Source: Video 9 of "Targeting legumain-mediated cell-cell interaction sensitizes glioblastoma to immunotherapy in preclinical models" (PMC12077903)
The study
The authors ask what LGMN, a protease made by tumour-associated macrophages, does in the macrophages themselves and in glioblastoma cells. They use cultured cells, LGMN inhibitors, knockdown and mouse tumour models.

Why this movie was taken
It is one of a pair (Videos 9 and 10) used to measure the movement speed of human THP1 macrophages with or without the LGMN inhibitor C11 (1 µmol/L). The text does not say which of the pair is which; by file order this one is probably the untreated control, but that is unsure. Cells were in a 96-well plate in an Incucyte live imaging system, one image every 15 min for 24 h (97 frames). The view is a single grey panel of unlabelled cells. The coloured circles and lines appear to be overlays from the TrackMate tracking software, marking detected cells and their tracks; they are not fluorescence. The colours run from blue at left to red at right, and their meaning is not stated. No clock or scale bar is visible.

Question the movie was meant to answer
How do THP1 macrophages move over a day in this condition, and how fast, for comparison with the other movie of the pair?

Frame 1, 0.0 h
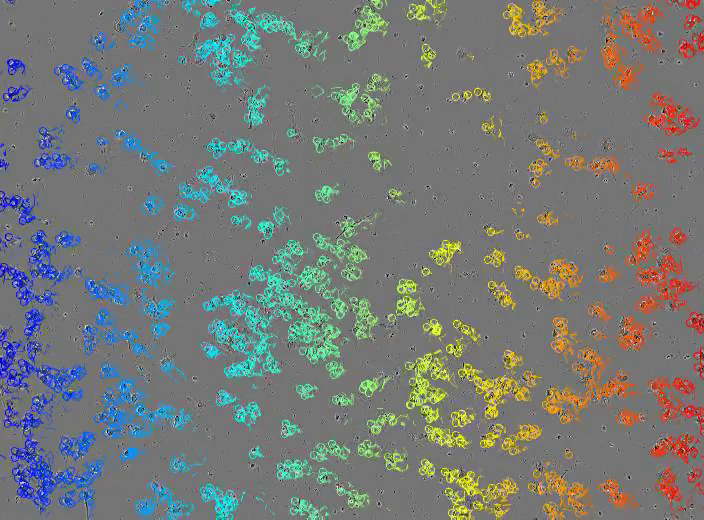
These are human THP1 macrophages, monocytic leukaemia cells that are usually made adherent and macrophage-like with phorbol ester, though the differentiation step is not given here. Macrophages generally crawl by pushing out actin-rich protrusions, gripping the substrate through integrins and pulling up the rear by myosin contraction. Legumain is an asparaginyl endopeptidase, active mainly in acidic endolysosomes but also secreted. It could affect crawling by processing matrix or adhesion-related proteins, or indirectly through signalling; in other macrophages it has been reported to bind integrin αvβ3 (PMC13271614). The experiment compares cell speed with and without its inhibitor C11; this movie is probably the untreated one, but that is uncertain.

At the start, the macrophages sit mostly in clumps and short chains, with few isolated cells and wide stretches of unoccupied substrate; spots and tracks cover under a fifth of the field. Such clumping may reflect cell-cell adhesion or uneven seeding, and a single frame cannot separate these. No chemical gradient is described, so any movement should be largely undirected.

The tracking lines are already drawn at time zero, so they must show movement still to come. Most are short, tangled and close to their clumps, and a few reach farther, but one frame does not reveal how many hours they span, so they cannot yet show net travel. Crowding may also cause the tracker to swap identities, so speeds within clumps need caution.

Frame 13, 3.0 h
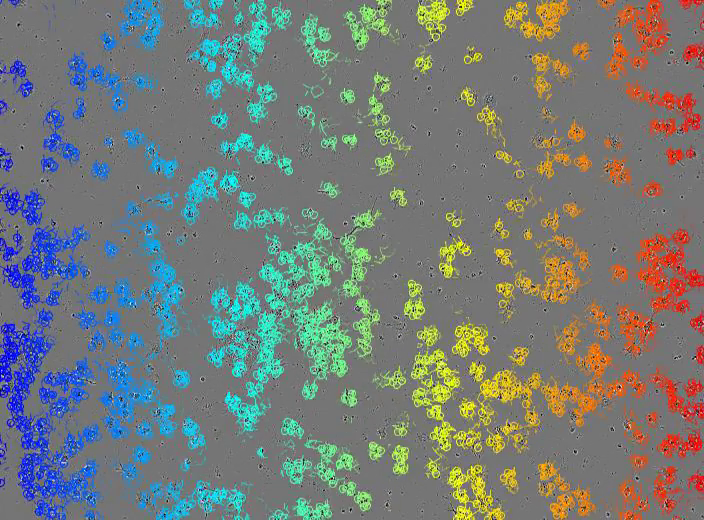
Over these three hours the macrophages mostly shuffle locally rather than leave their neighbourhoods. The large central group and the wide empty spaces persist, while several small chains and clumps change shape. Between the left-edge population and the central group, a loose column of scattered cells draws into an arched chain by about 2 h, and that chain has partly loosened by 3 h. Such brief gathering fits weak, reversible cell contacts combined with undirected crawling, probably driven by cycles of protrusion and rear retraction, though the actin itself is not visible. A few cells at group edges move out, but no common direction persists.

The area marked by spots and tracks nevertheless grows steadily, from about 18% to 26% of the field, in the side and central regions alike. Cells settling, newly detected cells or lengthening tracks could contribute; no division can be identified.

Around 2.5 h, tracks across the whole field stretch along one axis, then shorten again. Untracked particles on the substrate jump with the cells, by about three quarters of a clump width, and return 15 min later, so this is an image shift rather than coordinated migration, and it inflates speeds there.

Because the lines change with time, they cover a limited time window, so their shortness cannot show little net travel over 24 h.

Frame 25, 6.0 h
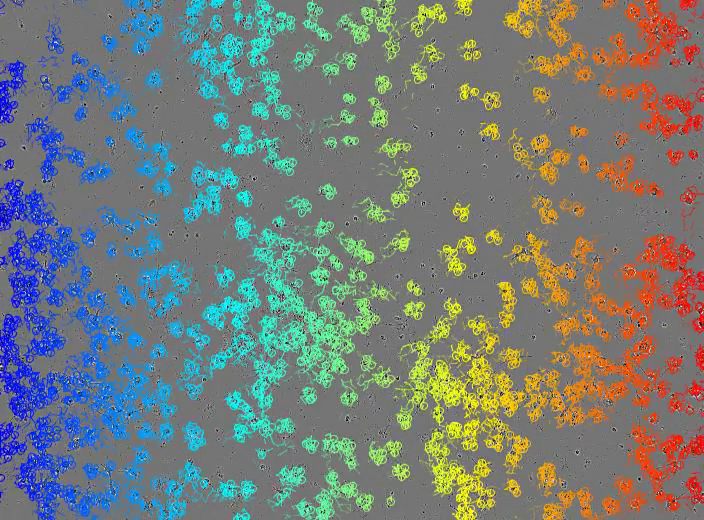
The macrophages keep rearranging without a shared heading, loosening some groups while condensing others. Next to the left-edge population, a loose column of cells reorganises by about 4.5 h into an open ring that lasts to 6 h, and scattered cells fill much of the gap between this population and the large central group. The central group also loosens, while the dense group to its lower right stays packed. Near the upper border, by contrast, cells draw together from about 5 h into a compact round aggregate, wider than the usual clump. This fits random crawling with breakable contacts: cells at group borders have free substrate to enter, whereas interior cells are hemmed in. Contact repulsion or local attraction could contribute, but neither is demonstrated.

The crawling is slow. Clumps isolated enough to follow shift by a median of only about a fifth of their own width in 2 h. The marked area still grows from about 26% to 31% of the field, so local dispersal alone is unlikely to explain the filling; new arrivals or better detection may add to it, and no divisions can be made out.

Many small clumps are tight rosettes of three or four circles that shift together, so some may be single spread macrophages detected several times. That would make spot speed partly a measure of shape change.

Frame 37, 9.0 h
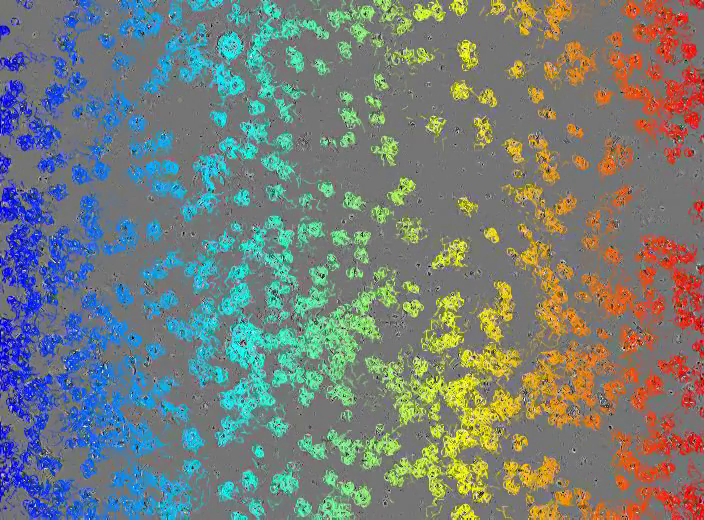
The macrophages keep rearranging locally without a shared heading, and gathering and dispersal go on side by side. The open ring beside the left-edge population breaks into an arc and small clusters by about 7 h, and its members are scattered by 9 h, so that arrangement lasted only a few hours. Meanwhile, on the left side of the central group, cells condense by about 7 h into a round aggregate with a dark centre that is still there at 9 h. The aggregate near the upper border sharpens into a compact disc by about 7 h and also holds its place throughout. These may reflect contact-mediated clustering, or cells gathering around debris or a dying neighbour. Repeated detection of one large cell is also possible, and nothing here shows engulfment or fusion.

The main empty areas persist while the marked area creeps from about 31% to 36% of the field, so contacts form and break faster than the population spreads.

Around 8 h, tracks stretch sideways or obliquely across the field and then shorten. Untracked particles shift in the same frame, by roughly two thirds of a clump width, and come most of the way back in the next, so this is an image shift like that at 2.5 h, not a burst of migration.

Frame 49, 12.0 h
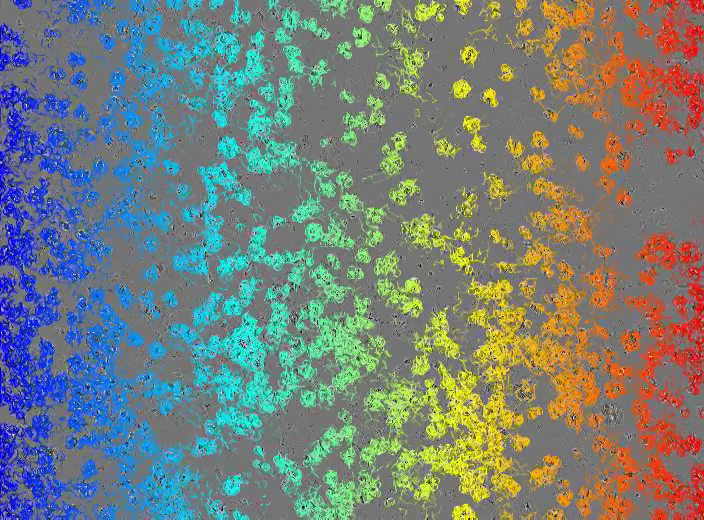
The macrophages keep crawling without a shared heading, and here small neighbouring groups join while a few compact ones hold together. Above the dense group at the lower right of centre stand two short columns of cells: the inner one stays a small island that changes shape, while the outer one meets cells from the adjoining group by about 10.5-11 h and becomes part of a nearly continuous band by 12 h. Border cells meeting by chance and briefly adhering could explain this; local attractants are possible but untested.

Both round aggregates persist through the interval in nearly the same places. The one near the upper border keeps a sharp outline; the one in the central group keeps its dark centre while more cells adjoin it. Such hours-long stability means these contacts are far more durable than those of the loose rings and chains, and would fit firm cell-cell adhesion or cells held around a common object. Fusion is not shown.

The left-edge population and the region above it fill most, and the marked area rises from about 36% to 42% of the field, whereas large openings on the right persist, so the cells are still far from evenly spread. Near the right-hand dense group, a cluster of cells or debris is left untracked at 12 h, so measured speeds may miss some of the cells.

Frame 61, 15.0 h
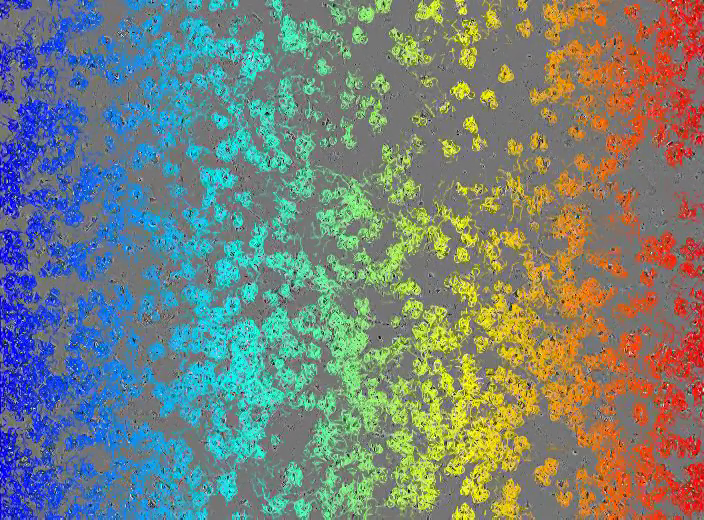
The macrophages continue to rearrange locally without a shared heading, and they differ clearly in mobility. In the sparse upper region right of centre, several small rosettes stay almost exactly in place for all three hours, as does one beside the rounded opening at the lower right. Elsewhere, cells crawl into new contacts. The middle of the central group extends downward and joins the cells below it, narrowing the opening between them, and a loose ring of cells takes shape above this group by 15 h.

The two long-lived round aggregates now give way. The one near the upper border opens a dark centre at about 13.25-13.5 h and loosens into its neighbours by about 14 h, having held together for some eight hours; the one in the central group merges with the cells around it. Neither therefore looks like a permanent, fused structure.

The stationary rosettes may be strongly adherent, well-spread macrophages, consistent with one cell being detected several times, though anchored clumps or dead cells are also possible. Averaging them with mobile cells could hide two populations.

The marked area rises smoothly from about 42% to 48% of the field. No divisions can be identified, and some new spots sit on faint granular patches that earlier went untracked, so better detection contributes. The large right-hand opening narrows yet persists.

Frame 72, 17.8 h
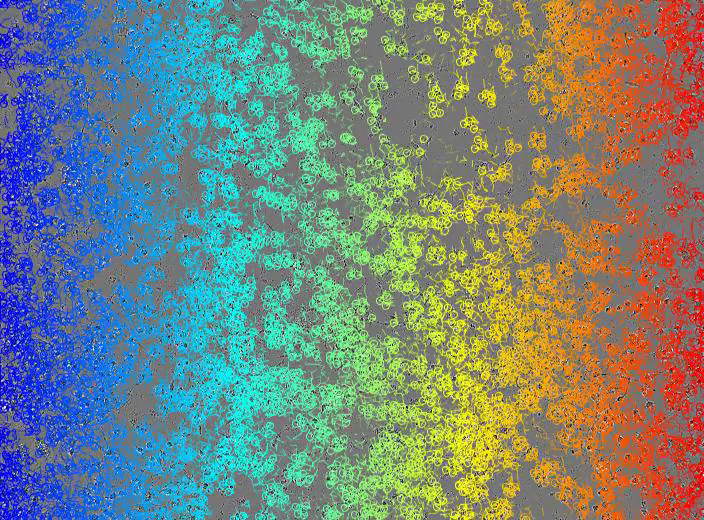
The macrophages continue to crawl locally without a shared heading while the field fills faster than before: spots and tracks mark about 48% of it at 15 h and 58% at 17.8 h. The gain is broad, in the upper left as well as in the lower right half, where cells bridge several gaps between the central group and the dense group beside it. The gap inside the loose ring above the central group fills by about 17 h, while a larger ring closes around a neighbouring gap. Random entry into free substrate, with brief contacts, could explain such local exchanges of open and occupied ground.

Crawling is unlikely to explain the overall rise, because isolated clumps move so little and the gain appears on both sides of the field at once. Cells settling, improved detection or division could contribute, and no division can be identified. Brief changes in how separate the spots look, as at 16 and 17.8 h, reflect image sharpness and do not interrupt the rise.

In the sparse upper region, several rosettes still hold nearly the same positions, while others shift or lose their outline. Faint granular patches beside them acquire new spots. Some cells may pause for hours before moving, so still and mobile cells need not be separate classes. The region itself remains open, so spreading is still uneven.

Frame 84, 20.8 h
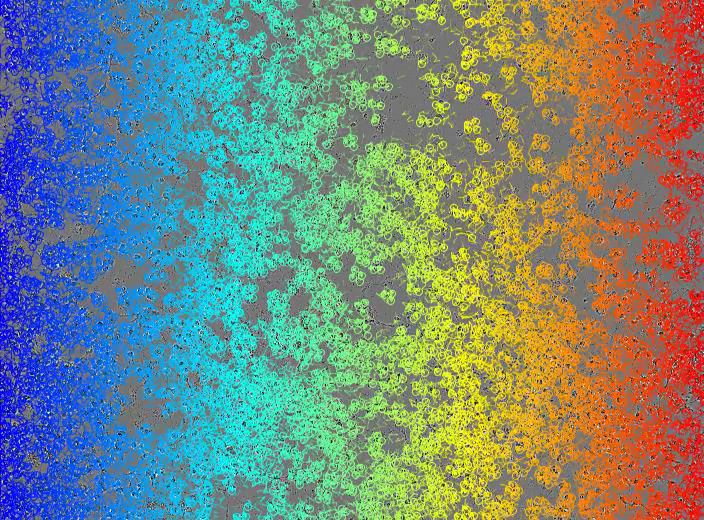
The macrophages now form a more continuous network across the lower half of the field and the upper left of the central group. Separate clumps at 17.8 h are mostly joined by 20.8 h, still without a shared heading. Local crawling into nearby gaps, with contacts that last longer in the crowd, could explain the joining.

The marked area climbs from about 58% to 68% of the field, nearly all of it by 20 h, and then slows. Repeated detection of spread cells or better detection remains possible. Slow proliferation cannot be excluded, although no divisions are visible and phorbol-treated THP1 cells largely stop entering S phase (PMC7347797).

Tracks stretch along one axis across the whole field at 18.5 h, and sideways at 20 h, then shorten. As in the earlier image shifts, this is not a burst of migration, and it would inflate speeds.

Crowding does not close every gap. An opening within the central group persists, and from about 19 h one rosette stands out inside it and barely moves; two rosettes in the sparse upper region also hold position while neighbours shift. This supports a slow or anchored subset, alive or dead. Untracked dark material bordering the central opening could be cells or debris.

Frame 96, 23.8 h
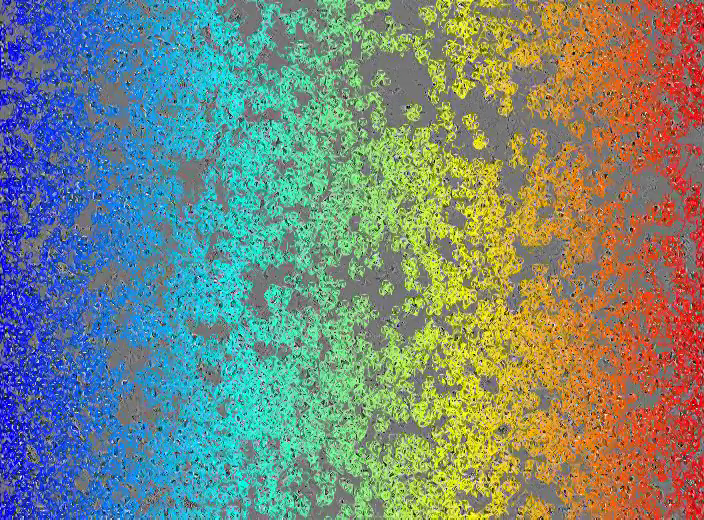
The macrophages end the day still crawling locally without a shared heading, but the layer has stopped filling. The area marked by spots and tracks peaks near 70% of the field at about 22 h and slips to about 66% by 23.8 h. Small gaps inside the central group and along its border with the dense group to its right close in some places and open in others. The sparse ground above the group and the central opening persist, so cells remain unevenly spread after a day. Crowded cells probably have only short free paths between contacts.

The cells also look more contrasted from about 22.5 h, with more dark and bright points among the spots. Rounding or thickening in the crowd could do this, as could a focus change.

The rosette inside the central opening stays almost in place throughout, as do two in the sparse upper region. Nearby, a short row of spots gathers by about 22 h into another rosette that then holds position. This supports a slow or anchored subset, or single spread cells detected repeatedly, though viability is unknown.

Tracks look shorter and cleaner at 23.2 h and heavier at 23.8 h, probably from image or detection changes. The movie alone therefore cannot show whether LGMN affects speed; that requires the C11 comparison, with similar crowding and detection in both.

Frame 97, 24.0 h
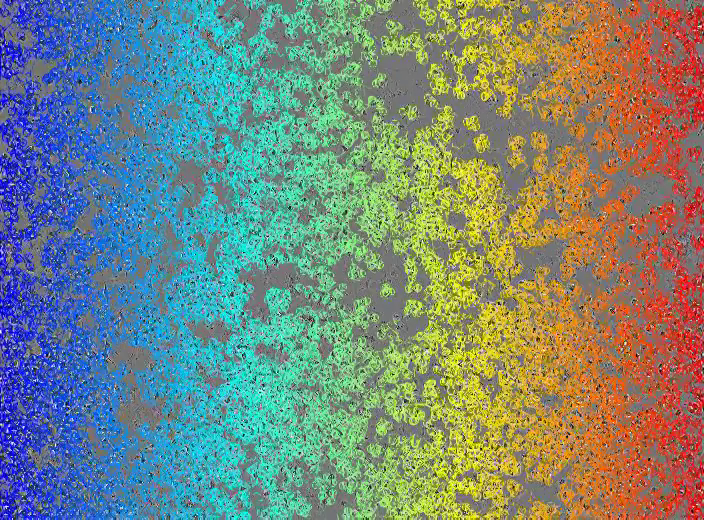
Over this last 15 minutes the macrophages keep essentially the same arrangement, as expected for cells that crawl slowly and meet neighbours after short distances. The central opening, the sparse upper region and the gap beside the right-hand dense group all persist, and no common heading appears.

The rosette inside the central opening stays in place. One in the sparse upper region also holds position, but the dense tangle of tracks covering it at 23.8 h has cleared to a few separate circles. That is probably spot jitter or identity swapping around a nearly stationary cell or clump, so measured speed need not mean crawling.

Tracks are lighter across the field, and some small gaps along the border of the central group show again, one with untracked grainy material that could be cells. Overlying tracks and changing detection can therefore hide or reveal small gaps without any cell moving.

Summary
THP1 macrophages are known to crawl by actin protrusion, integrin grip and rear contraction. Legumain might alter this through matrix, adhesion or signalling, but none of that machinery is visible here. At 0 h the tracked cells lie in separate clumps with wide open substrate. They wander locally and slowly: clumps isolated enough to follow shift by a median of about a fifth of their own width in 2 h over the first 6 h. Contacts differ in lifetime. An open ring lasts only from about 4.5 to 7 h, whereas a round aggregate near the upper border holds from about 5.5 to 13.5 h, and another in the central group from about 7 h until it merges with its surroundings by about 13-15 h. No shared heading appears. Meanwhile the area marked by spots and tracks rises steadily from about 18% of the field to 42% at 12 h and 70% at 22 h, then slips to about 65%. Such slow crawling cannot easily produce that rise. Repeated or improved detection, longer tracks, newly settled cells, cells entering from outside the field or division could contribute; no divisions are identifiable. At 24 h the central opening and the sparse upper region remain.

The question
The movie answers how the cells move only partly, and how fast not in absolute units. Frames from 0 to 15 h show the mode best: the cells wander locally, without a shared heading, making and breaking contacts, and some clusters stay in place for hours. Absolute speed cannot be read because there is no scale bar, tracks cover a limited time window, and one cell may carry several circles. Image shifts near 2.5 and 8 h, seen in untracked particles too, and field-wide track stretching at 18.5 and 20 h would inflate measured speeds, and later crowding invites identity swaps. Whether LGMN inhibition changes speed requires the paired movie, with the treatment of each confirmed. The pair is not matched in density: in the other movie, spots and tracks already mark about 41% of the field at the start and 86% by 8 h, so crowding could itself change measured speed.

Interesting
First, a few rosettes, in the sparse upper region and the central opening, hold position for hours while neighbours rearrange. They could be anchored macrophages, pausing cells or dead clumps. I am fairly sure of the stillness but unsure of the cause; nuclear, membrane and viability dyes would separate these.

Second, compact round aggregates outlast loose rings and chains by several hours before they loosen or merge. Firm cell-cell adhesion, gathering around debris or a dying cell, and local attraction are all possible. Confidence is good that they last and later lose their form, and low for any mechanism. Comparing contact lifetimes with simulated random walkers, then blocking integrins or chemokine receptors, and a death dye at their centres, would test this.

Third, the field fills about fourfold by 22 h although cells barely travel, and the side regions become dense while central and upper openings persist. Settling, division, uneven seeding or substrate differences could cause this, but changing focus or detection could mimic it, and some new spots do appear on previously untracked granular patches. I have low confidence in a biological cause. Nuclear counts on raw images, with EdU labelling and washing off of unattached cells, would separate these.

